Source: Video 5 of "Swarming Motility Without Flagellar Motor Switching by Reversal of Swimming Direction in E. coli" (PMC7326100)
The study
The authors film E. coli lacking cheY, whose flagellar motors do not switch rotation direction (they turn counterclockwise only), in crowded swarms on soft Eiken agar containing the surfactant Tween 20. They track cells and image the flagellar filaments.

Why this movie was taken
To see what the filaments and the cell do as a swarmer cell moves among its neighbours. Cells from the swarm monolayer carried a cysteine-modified flagellin (FliC S353C), were stained with Alexa Fluor 568 maleimide, which labels the filaments, and were returned to a swarm. They were then imaged between a thin PDMS sheet and a glass coverslip. Single greyscale fluorescence panel, 100x oil objective; bright is dye signal. No separate cell body marker is described, and unlabelled neighbours may be present but unseen. Recorded at 80 fps (10 ms exposure), played at 25 fps; the printed clock runs from -0.9000 to 1.2375 s, with zero a reference instant chosen by the authors. Scale bar 5 µm.

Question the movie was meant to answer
How do the position, orientation and direction of travel of the cell change over time, and how are the filaments arranged and shaped meanwhile?

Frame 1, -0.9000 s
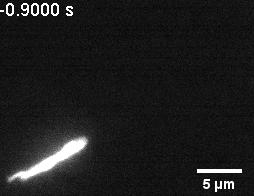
This is a single peritrichous *E. coli* swarmer. Several flagella arise along its sides, each a helical flagellin filament joined by a flexible hook to a rotary motor driven by proton flow. When motors turn counterclockwise, the left-handed normal-form filaments are known to wrap into a bundle that pushes the body from behind. In wild type, phosphorylated CheY binds the motor's switch and favours clockwise rotation, which can change a filament's helical form, pull it out of the bundle and reorient the cell. Without cheY that route is closed, so the movie asks whether a cell among crowded neighbours can still change heading or direction, and what its filaments do meanwhile.

At -0.9 s the filaments appear gathered into one bundle aligned with the body. The labelled structure is about 10 µm long, with a broad, blunt end that is probably the body outlined by dye and filaments, tapering to a thin, kinked tail whose bend fits the helical end of a bundle. No filament splays sideways, although saturated signal could hide some lying along the body. This arrangement predicts travel with the blunt end leading, but one frame cannot show movement, and any neighbours are unlabelled.

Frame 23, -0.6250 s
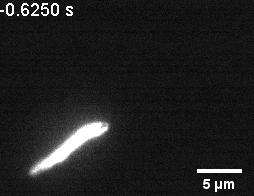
The cell is swimming forward, blunt end first, pushed by filaments trailing from the other end, which confirms the prediction from the opening frame. Both ends advance about 2.5 to 3 µm in 0.275 s, roughly 10 µm/s, nearly along the long axis, with only a slight change in heading.

The filaments rearrange as the cell advances. The thin tail swings from one side of the axis to the other and ends as a straighter taper, while the outline bows and then becomes gently S-shaped. A rotating flexible helix would probably look like this, with body roll contributing; bundles often turn near or above 80 Hz, so the frame rate cannot give the rotation direction. A tuft stands off the flank at -0.7125 s and is gone by -0.675 s, probably a filament briefly loose from the bundle or a helical crest rolling into view. The dimmer notch at the leading pole suggests filaments along both flanks outline a weakly labelled body. Nothing here shows a reversal.

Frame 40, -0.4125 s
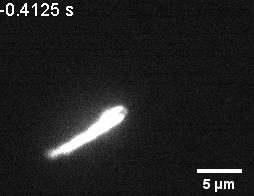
The cell keeps swimming blunt end first, with the filaments still bundled behind it. Both ends advance about 2.7 µm in 0.21 s, roughly 13 µm/s and a little faster than before, at a fairly even pace. The end-to-end axis hardly turns, but the front 4 µm does, by nearly 20°, straightening the S-shape and then tilting past the bundle. The leading pole veers to the same side and travels some 10° off the long axis. The body therefore probably wobbles on the bundle, and steers a little as it does; fluid or unseen neighbours could also push it, and the motors need not have changed anything.

The bundle's outline is smooth until -0.525 s, then shows bumps along one flank at -0.4875 s, about 2 to 3 µm apart. That is close to the pitch of normal-form filaments (known to be about 2.2 to 2.5 µm), so these are probably helical crests, though saturation makes the spacing approximate. The flank is mostly smooth again by -0.4125 s. The dim notch at the leading pole opens, closes and returns, as expected if the body rolls against the bundle and carries flank filaments in and out of view. Nothing shows the bundle coming apart.

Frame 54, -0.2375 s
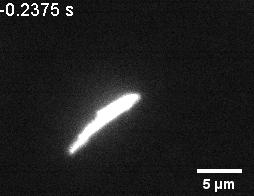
The cell keeps swimming blunt end first, but body and bundle now flex against each other. The leading pole advances about 2.1 µm in 0.175 s, roughly 12 µm/s, faster in the first half than in the second. By -0.35 s the body has steepened while the bundle swings the opposite way. They line up near -0.30 s, then bend the other way by -0.2375 s. The end-to-end axis has turned about 9°, but mostly because the tail swung, so this is not yet a clear change of heading. Flexible hooks probably let the bundle pivot about the body, producing this wobble; drag from unseen neighbours could also bend it.

From -0.35 s a small shoulder stays about 5 µm behind the leading pole, on the same flank. It probably marks the rear of the body, leaving about 5 µm of bundle trailing. Its steady side gives no support for rapid body roll here. No filament visibly leaves the bundle.

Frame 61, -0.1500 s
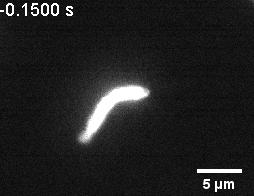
The cell now turns its body sharply relative to the bundle, well beyond the earlier wobble, without losing speed. The front 4 µm or so swings about 25° while the rear turns about 12° the other way, so a bend of roughly 20 to 25° deepens steadily to 55 to 60°. The leading pole advances about 1.1 µm in 0.0875 s, still roughly 12 µm/s, while the tail is drawn in by about 1.8 µm, and the bend shortens the end-to-end distance from about 10 to a little over 9 µm. The bundle therefore still delivers thrust; probably its push against a body held off axis, or deflected by an unseen neighbour, makes the two pivot on their flexible hooks. A large wobble remains possible. None of these requires a motor to switch.

The bend forms ahead of the shoulder, which is visible until -0.175 s, so I now doubt that the shoulder marks the rear of the body; it may be filaments lying beside the junction, unless the body itself flexes. The bundle's tip looks diffuse at -0.15 s, perhaps from loosening or defocus, but no filament clearly separates.

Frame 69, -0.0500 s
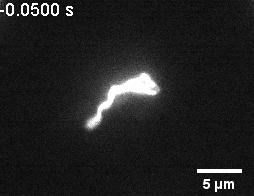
The filaments begin to redistribute from the trailing bundle toward the front, while the cell still swims blunt end first at undiminished speed. The leading pole advances about 1.2 µm in 0.1 s, roughly 12 µm/s, so neither the bend nor the first loosening has stopped it. The bundle is still thick at -0.0875 s, but by -0.0625 s it has become a thin, wavy strand. Over the same frames a bump on the outer flank near the leading pole grows into a lobe, splaying about 2.5 µm from the pole by -0.05 s. Some filaments have probably left the bundle and opened around the front of the body, perhaps because the sharp bend puts the bundle's thrust across the body, or because of contact with an unseen neighbour. Slower bundle rotation, with less blur within each exposure, could also explain the thinning, but not the lobe.

The strand's crests lie roughly 2 to 2.5 µm apart, consistent with normal-form filaments (pitch about 2.2 µm; PMC6048115), so no motor switch need be invoked. The strand starts about 5 µm behind the pole, near the earlier shoulder, so this is where filaments leave the thick front part; whether it is also the exact rear of the body cannot be told.

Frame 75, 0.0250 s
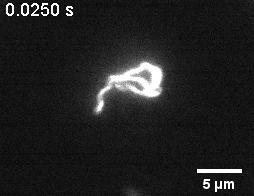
The cell now stops, just after its filaments began to leave the bundle, and the trailing bundle splits further as filaments move toward the front. The leading pole gains only about 0.3 µm in 0.075 s, most of it before -0.03 s, while the tail tip draws in about 1.8 µm. Because the cell kept its speed through the bend and the first splaying, loss of the bundle probably caused the stall rather than the other way round. At -0.025 s a second free end separates from the tail, and the remaining strand shortens. From 0 s the thick forward mass opens, and by 0.025 s filaments bow out up to about 3 µm from the rest in a loop running from the leading pole back to the rear.

Two thinner lines below the loop enclose a dim strip about 4 to 5 µm long. It could be the weakly labelled body outlined by flank filaments, but it is hardly dimmer or brighter than the inside of the loop, so it may be a gap. Counterclockwise filaments are known to press toward the body (PMC6048115), so the detached ones have probably slid forward under their own thrust and buckled. An unseen neighbour could also be pushing them. The loop is too broad to assign a helical form, and no backward travel is visible yet.

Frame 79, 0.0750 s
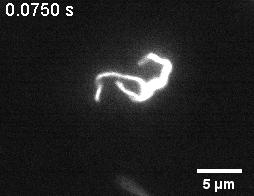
The filaments are reassembling into a second bundle at the front of the stalled cell. By 0.05 s the rear end of the loop has pulled free of the trailing strand. It then withdraws forward, so at 0.075 s a thick, hooked bundle some 8 µm long projects from the former leading end. It probably holds most of the filaments, since only a thin strand, perhaps one or a few filaments, still trails. Flexible hooks are known to let bundles form at either pole, wherever the motors sit (PMC6126814), so counterclockwise filaments coming together could wind up again here without any motor switching; pushing from that end, they would drive the body back the way it came. The lower edge of the bright mass slips back about 1 to 1.5 µm, but the new bundle reaches outward, so reversal is not yet established.

The lower thin line now also has a free end, and the dim strip has opened and widened to about 1.6 µm, as dark as the inside of the loop and too wide for a body. It is a gap between filaments, and the body probably lies under the saturated mass. A blurred, probably labelled neighbour has entered more than 8 µm away, too far to be deflecting this cell.

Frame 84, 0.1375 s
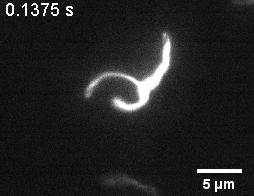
The stalled cell's forward filaments are consolidating into a second bundle while others remain behind, so the body is now pushed from opposite sides: counterclockwise, left-handed filaments are known to thrust toward the body they are attached to (PMC6048115). The forward bundle unfurls: its sharp bend shifts toward the tip and flattens, the tip swings outward about 4 µm, and by 0.1375 s it is a gently curved shaft reaching about 6 µm from the junction with the trailing strand. An outward-travelling bend is what such filaments driving fluid away from the cell would probably give, though elastic recoil could also straighten it.

The lower thin line thickens abruptly by 0.0875 s and then holds as a stout hook, so it probably contains several filaments. The trailing strand relaxes into a smooth arc, far broader than one normal-form turn; it may be a bent filament whose fine helix blurs as it spins.

The hook's outer edge slips back about 1 µm, but the junction moves only about 0.5 µm. The body, still unresolved, has therefore not clearly reversed.

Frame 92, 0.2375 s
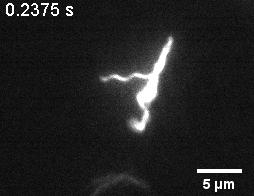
The stalled cell is still pushed by opposed groups, but the new forward bundle now straightens and is probably starting to take in the trailing strand. Bumps about 2 to 2.5 µm apart show along the bundle at 0.175 s. By 0.1875 s it is smooth, and it soon becomes a straight taper. The trailing strand's arc straightens into a clear wave with crests about 2.5 µm apart, supporting the idea that its fine helix had been blurred. Both spacings fit normal-form filaments, so no motor switch need be invoked, although handedness is not visible. The strand's junction creeps about 1 µm along the bundle, as if filaments were zipping together.

The lower hook extends about 2.3 µm away from the bundle. Its sharp bend moves outward and its neck thins, much as the forward bundle unfurled.

The bright bulge between them, some 3 µm long, probably contains the body. The bulge and bundle tip slip back only about 0.5 µm, a hint of reversal at most.

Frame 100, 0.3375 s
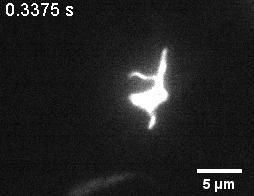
The stalled cell is probably swinging its body across the new bundle while drawing the old trailing strand into it. The bright bulge thought to hold the body broadens steadily from about 2.2 to 4.3 µm, and its long axis now lies nearly crosswise to the bundle, which turns only about 10°. Flexible hooks would permit such a pivot, with opposed filament groups supplying torque, though filaments gathering around the body could also broaden it.

The strand keeps its wave but shortens from about 5.5 to 3 µm. Its junction stays almost fixed while the bundle tip withdraws about 1.3 µm, mostly after 0.30 s, so the junction now lies nearer the tip. This fits filaments zipping together, although tilt out of focus could add shortening.

The lower tail alternates between hooked and straight, probably a helical bend viewed at different rotation angles, which weakens my earlier reading of its unfurling. The bulge's centre hardly moves: the cell is reorienting, not yet clearly reversing.

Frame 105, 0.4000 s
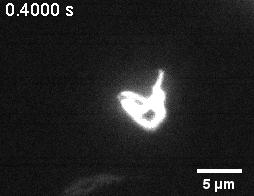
The cell is gathering its opposed filaments into a single group folded against the body, ending most of the pushing of one group against another. The old trailing strand shortens steadily from about 3 µm, lies almost alongside the bundle as a stub at 0.3875 s, and is gone by 0.40 s. That final alignment favours zipping into the bundle over tilting out of focus. The lower tail merges into the bright mass by 0.375 s.

The mass then opens into a V, with dim gaps appearing from 0.3875 s. Its oblique arm, about 5 µm long, has a dim notch at its outer end like that at the leading pole earlier, so it is probably the body outlined by filaments, supporting the swing across the bundle. Filaments probably loop around the gap at the V's bend.

The bundle tip withdraws about 2.4 µm and the lower edge shifts back nearly 2 µm, while the flank opposite the notch stays put. The notched end, meanwhile, reaches outward by about 1.4 µm in 0.0625 s, away from the remaining bundle. Folding and reorientation account for part of this, but it is the first steady outward movement of a probable body pole since the stall.

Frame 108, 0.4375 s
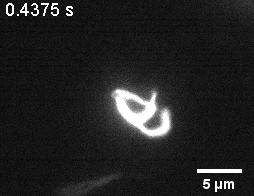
The cell is probably rebuilding a bundle behind the end of its body opposite the notched pole, giving it filaments placed to push along a new axis. The loop around the gap at the V's bend widens by 0.4125 s. Its far limb then thins near the outward bundle and separates by 0.4375 s, leaving a stout, curved hook with a free end. Most filaments have probably shifted into this hook, so the last note's single group was premature: a thin remnant still points the old way. That remnant shortens by about 2.4 µm, faster with each frame, as its filaments fold or are drawn in, though tilting could contribute.

The dim strip between the flank filaments widens threefold within 0.04 s, to about 1 to 1.5 µm. A rigid body would not widen like this, so the strip is more probably a gap opening between filament strands, with the body in the thick arm that ends in the notch. The notched pole keeps moving outward, about 0.7 µm (roughly 18 to 20 µm/s), but the hook's lower edge expands about 0.6 µm the other way. The new bundle may be starting to push, though sustained swimming is not established.

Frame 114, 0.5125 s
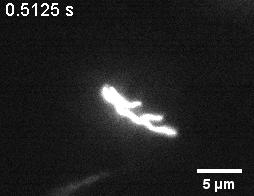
The cell now sweeps its filaments back from the notched pole, rebuilding a propulsive arrangement along the new axis. The remnant pointing the old way shrinks away by 0.4625 s as the upper flank strand pulls free of the inner arc. Three free-ended groups then swing rearward, and the stout hook uncurls into a gently wavy trailing shaft, probably through counterclockwise thrust plus drag from forward motion. Two side strands remain unbundled at 0.5125 s, joining the main axis at different points, as expected of flagella arising along the sides but not yet zipped together.

The notched pole advances about 1.2 to 1.5 µm, mostly before 0.475 s, then nearly pauses. Meanwhile the hook's tip extends the other way, so much of the change is unfolding; only in the last two intervals does the rear end edge forward too, hinting at renewed swimming.

The dim strip between the flank strands opens at its rear, as a gap would; the body more likely lies in the thick, notched front, about 3 to 4 µm long.

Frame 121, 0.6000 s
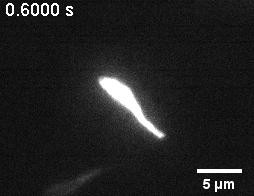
The cell has re-bundled its filaments and is swimming again, notched pole first, along its new axis. The loose strands join the trailing shaft in turn. The rear one merges by 0.525 s, while the one beside the body shortens to a stub at 0.55 s and is gone by 0.575 s, as neighbouring counterclockwise filaments probably wrap together.

The shaft is wavy at first, with crests about 2.5 µm apart, fitting normal-form filaments. By 0.575 s it is a smooth taper, probably because the assembled bundle spins fast enough to blur its helix within each exposure.

The leading pole advances about 0.8 µm in 0.0875 s. It moves at only about 6 µm/s while strands are still loose, and at 10 µm/s or more once the last ones are joining, so thrust returns as the bundle forms. The axis also turns about 10°, largely because the bundle's tip swings. The thick front broadens to about 2 µm and its notch nearly fills, probably as filaments gather around the body. Its persistence ahead of the bundle supports placing the body there. Nothing requires a motor switch.

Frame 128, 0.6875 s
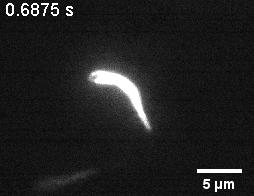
The cell keeps swimming notched pole first, but its body and bundle now pivot against each other again. The leading pole advances about 1.1 µm in 0.0875 s, still roughly 13 µm/s, while the cell goes from nearly straight at 0.625 s to bent by about 55 to 60° at 0.6875 s, fastest in the last two intervals. The front swings about 30° one way and the trailing bundle 20 to 30° the other, so the end-to-end axis barely turns. The pole's own path does start to veer with the front from about 0.65 s, but the bundle still follows the old line: a new heading is beginning at most. The bend is centred about 4 to 5 µm behind the pole, probably where flexible hooks let the bundle pivot about the body's rear.

A similar bend at -0.15 s also left the cell's speed unchanged at first and was followed by breakup only about 0.1 s later. Bending alone therefore need not slow the cell or immediately disrupt the bundle. The front narrows early and its notch reopens from 0.65 s, probably as flank filaments settle back along the body or body roll changes the view.

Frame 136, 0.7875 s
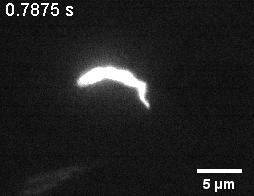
The cell's leading end is now following a curved path, still notched pole first with its filaments mostly bundled behind. The leading pole moves about 1.5 µm in 0.1 s, roughly 15 µm/s and faster in the first half. Its path already lies some 50 to 60° off the line it held at 0.60 s, and bends only slightly more within this interval. The front swings about 30°, and this time the bundle's base swings the same way, so the end-to-end axis turns about 20°. The labelled mass as a whole has not yet followed the pole. Bend and bundle therefore seem to be steering the front before the rest; off-axis thrust from the bent bundle would probably do this, perhaps helped by an unseen neighbour.

The bend moves forward to about 3 to 3.5 µm behind the pole, consistent with a body of that length. The notch disappears by 0.75 s, probably through body roll or filament movement.

The bundle's tip dims and steps sideways from 0.70 s, then becomes a thin, sharply kinked end about 2.7 µm long at 0.7875 s. A few longer filaments with a helical crest in view could explain this, or early loosening. No separate filament splays out.

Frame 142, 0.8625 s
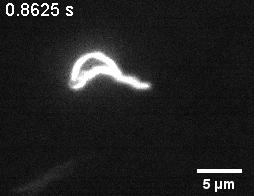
The cell is starting to come unbundled again: filaments on the outer flank of its bend bow away from the front while others still trail. The flank bulges at 0.825 s, a dim gap opens by 0.8375 s, and by 0.8625 s an arc runs from near the leading pole to about 5.5 µm behind it, standing some 1.5 µm clear of the inner strand. The trailing shaft thins as the arc opens, probably because these filaments have slipped forward and buckled while still turning counterclockwise. The arc and the straighter inner arm, about 4 µm long, meet at the notched pole, and either could hide the body.

This repeats the bend-then-loop sequence seen before the first stall, so bending probably promotes unbundling after a delay. The tail's kink straightens, favouring a passing helical crest over early loosening at the tip.

The pole advances about 0.9 µm (roughly 12 µm/s) without slowing as the arc opens, while the tail tip swings without advancing. The front barely turns, so the curved path has paused; no reversal is visible.

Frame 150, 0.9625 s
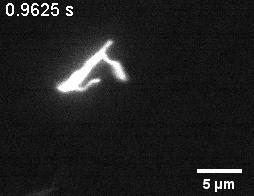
The cell sorts its loosened filaments onto a new axis while it keeps swimming notched pole first, without the stall that accompanied the first breakup. The rear end of the outer arc pulls free by 0.90 s; the arc then uncurls into a nearly straight shaft by 0.95 s, about 40° from the previous end-to-end axis. The old trailing strand's junction slides from about 3 to 6 µm behind the pole, so its filaments are probably zipping onto this shaft as before, leaving a side branch.

The inner arm thins and frees its rear end at 0.9125 s, so it was filaments, not the body, which more likely lies in the thick front of the new shaft.

The pole advances about 1.7 µm, faster after 0.90 s, and the old tail follows. This time the freed ends point rearward, probably why thrust persists. The path still lies some 40° off the new shaft, so the heading has not yet followed it.

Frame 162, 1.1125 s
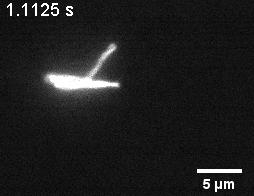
The cell is turning its body out of line with the last shaft and rebuilding its bundle behind it. By 1.0125 s the front lies some 40° off the rear half; the bundle then swings in behind it, leaving a nearly straight cell about 8 µm long by 1.1125 s, turned roughly 45°. So the shaft realigned with the cell, not the heading with the shaft, as I had expected. Hooks probably act as the pivot. The notched pole advances about 1.8 µm (12 µm/s), slowing after 1.0625 s, without reversing.

The old side branch shortens and merges by 1.0375 s, supporting zipping. But another strand peels off the opposite flank, frees its tip by 1.0625 s and stands nearly 5 µm long, about 60° from the bundle. Its waves at 1.0875 s, about 2 µm apart, roughly fit normal form; it then looks smooth, probably blurred by rotation. It was probably left behind as the bundle swung away, with no motor switch needed.

Flank strands briefly enclose a dim slit at the front, probably outlining the body.

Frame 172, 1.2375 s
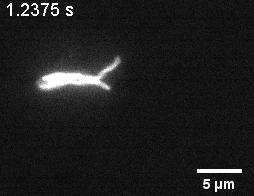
The cell keeps swimming notched pole first and is zipping its last loose strand back into the bundle. The strand's junction slides from about 5 to 6.5 µm behind the pole, while its free length falls from about 4.4 to 3 µm and its angle to the bundle narrows. Its wave reappears from 1.20 s. The bundle tip advances about 1 µm with the cell, leaving a short Y-shaped end, so re-bundling is incomplete.

A short filament springs off the same flank at 1.15 s, shows a free tip at 1.175 s and lies back along the front by 1.20 s. The pole advances about 1 µm, roughly 8 to 10 µm/s, on a path slightly oblique to the axis.

The cell thus stalled, reoriented and rebundled with no sign that motors switched. Whether the same pole led after the stall is unsettled, because the unlabelled body could not be followed through it.

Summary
Several flagella drive this peritrichous *E. coli* swarmer, and its motors, lacking CheY, should turn only counterclockwise. From -0.90 s it swims blunt end first at 10 to 13 µm/s, pushed by one trailing bundle. By -0.15 s it bends by nearly 60° yet keeps its speed. From about -0.06 s filaments leave the bundle and splay around the front; only then, from about -0.04 s, does the cell stop.

A second bundle then projects from the front, while a wavy strand and a lower tail point elsewhere. Counterclockwise filaments thrust toward the body (PMC6048115), so these opposed groups probably push against each other until about 0.40 s, when the old strand has joined the new bundle. A notched pole moves outward from about 0.34 s, the filaments sweep to a new rear from 0.44 s and form one bundle by 0.60 s. The cell then swims off in nearly the opposite direction, regaining about 13 µm/s as the bundle completes. It bends again at 0.69 s and partly unbundles from 0.83 s, but keeps moving. One strand is still unzipped at 1.24 s.

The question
The movie answers this partly. Direction of travel is clear: the later path (0.69 to 1.24 s) lies roughly 150° from the opening one, after a stall of about 0.4 s, with net displacement back toward where the cell came from. Filament arrangement is clear too: one bundle, splayed and opposed groups (-0.0500 to 0.3375 s), then a bundle on the other side. Resolved waves of about 2 to 2.5 µm fit normal form, but handedness and rotation are not visible.

Body orientation is inferred and stays open. The front lies along similar lines at -0.0500 and 0.6875 s, as an exchange of leading poles would give, but the bright mass between lies near the bundle's axis at about 0.2 s, nearly crosswise at 0.34 s and along a third line at 0.5 to 0.6 s, so a body swing is not excluded. The pole cannot be followed from about 0.04 to 0.375 s.

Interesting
1. A bend near 60° precedes both breakups by 0.1 s or more (-0.15 s, then -0.06 s; 0.69 s, then 0.83 s), without first slowing the cell, whereas a bend of about 35° at -0.35 s passes harmlessly. Sharp bending may destabilise bundles, perhaps through body–bundle misalignment or contact. Moderate confidence, from two events in one cell. Test: bend angle against unbundling across many cells with labelled neighbours, and in mutants with altered hook stiffness.

2. The first breakup ends in near-reversal, but the second does not even stall the cell. The outcome may depend on where freed filaments point: forward at 0.075 s, rearward by 0.95 s. Low to moderate confidence. Test: two-colour imaging of body and filaments, scoring freed-filament direction against subsequent travel.

3. Loose strands rejoin by a sliding junction (0.34 to 0.40 s; 1.11 to 1.24 s), suggesting zipping from base to tip by rotation and fluid coupling. Moderate confidence; defocus could mimic shortening. Test: faster three-dimensional imaging, with motor speed lowered by reducing proton motive force or fluid viscosity varied, predicting changed zipping rates.

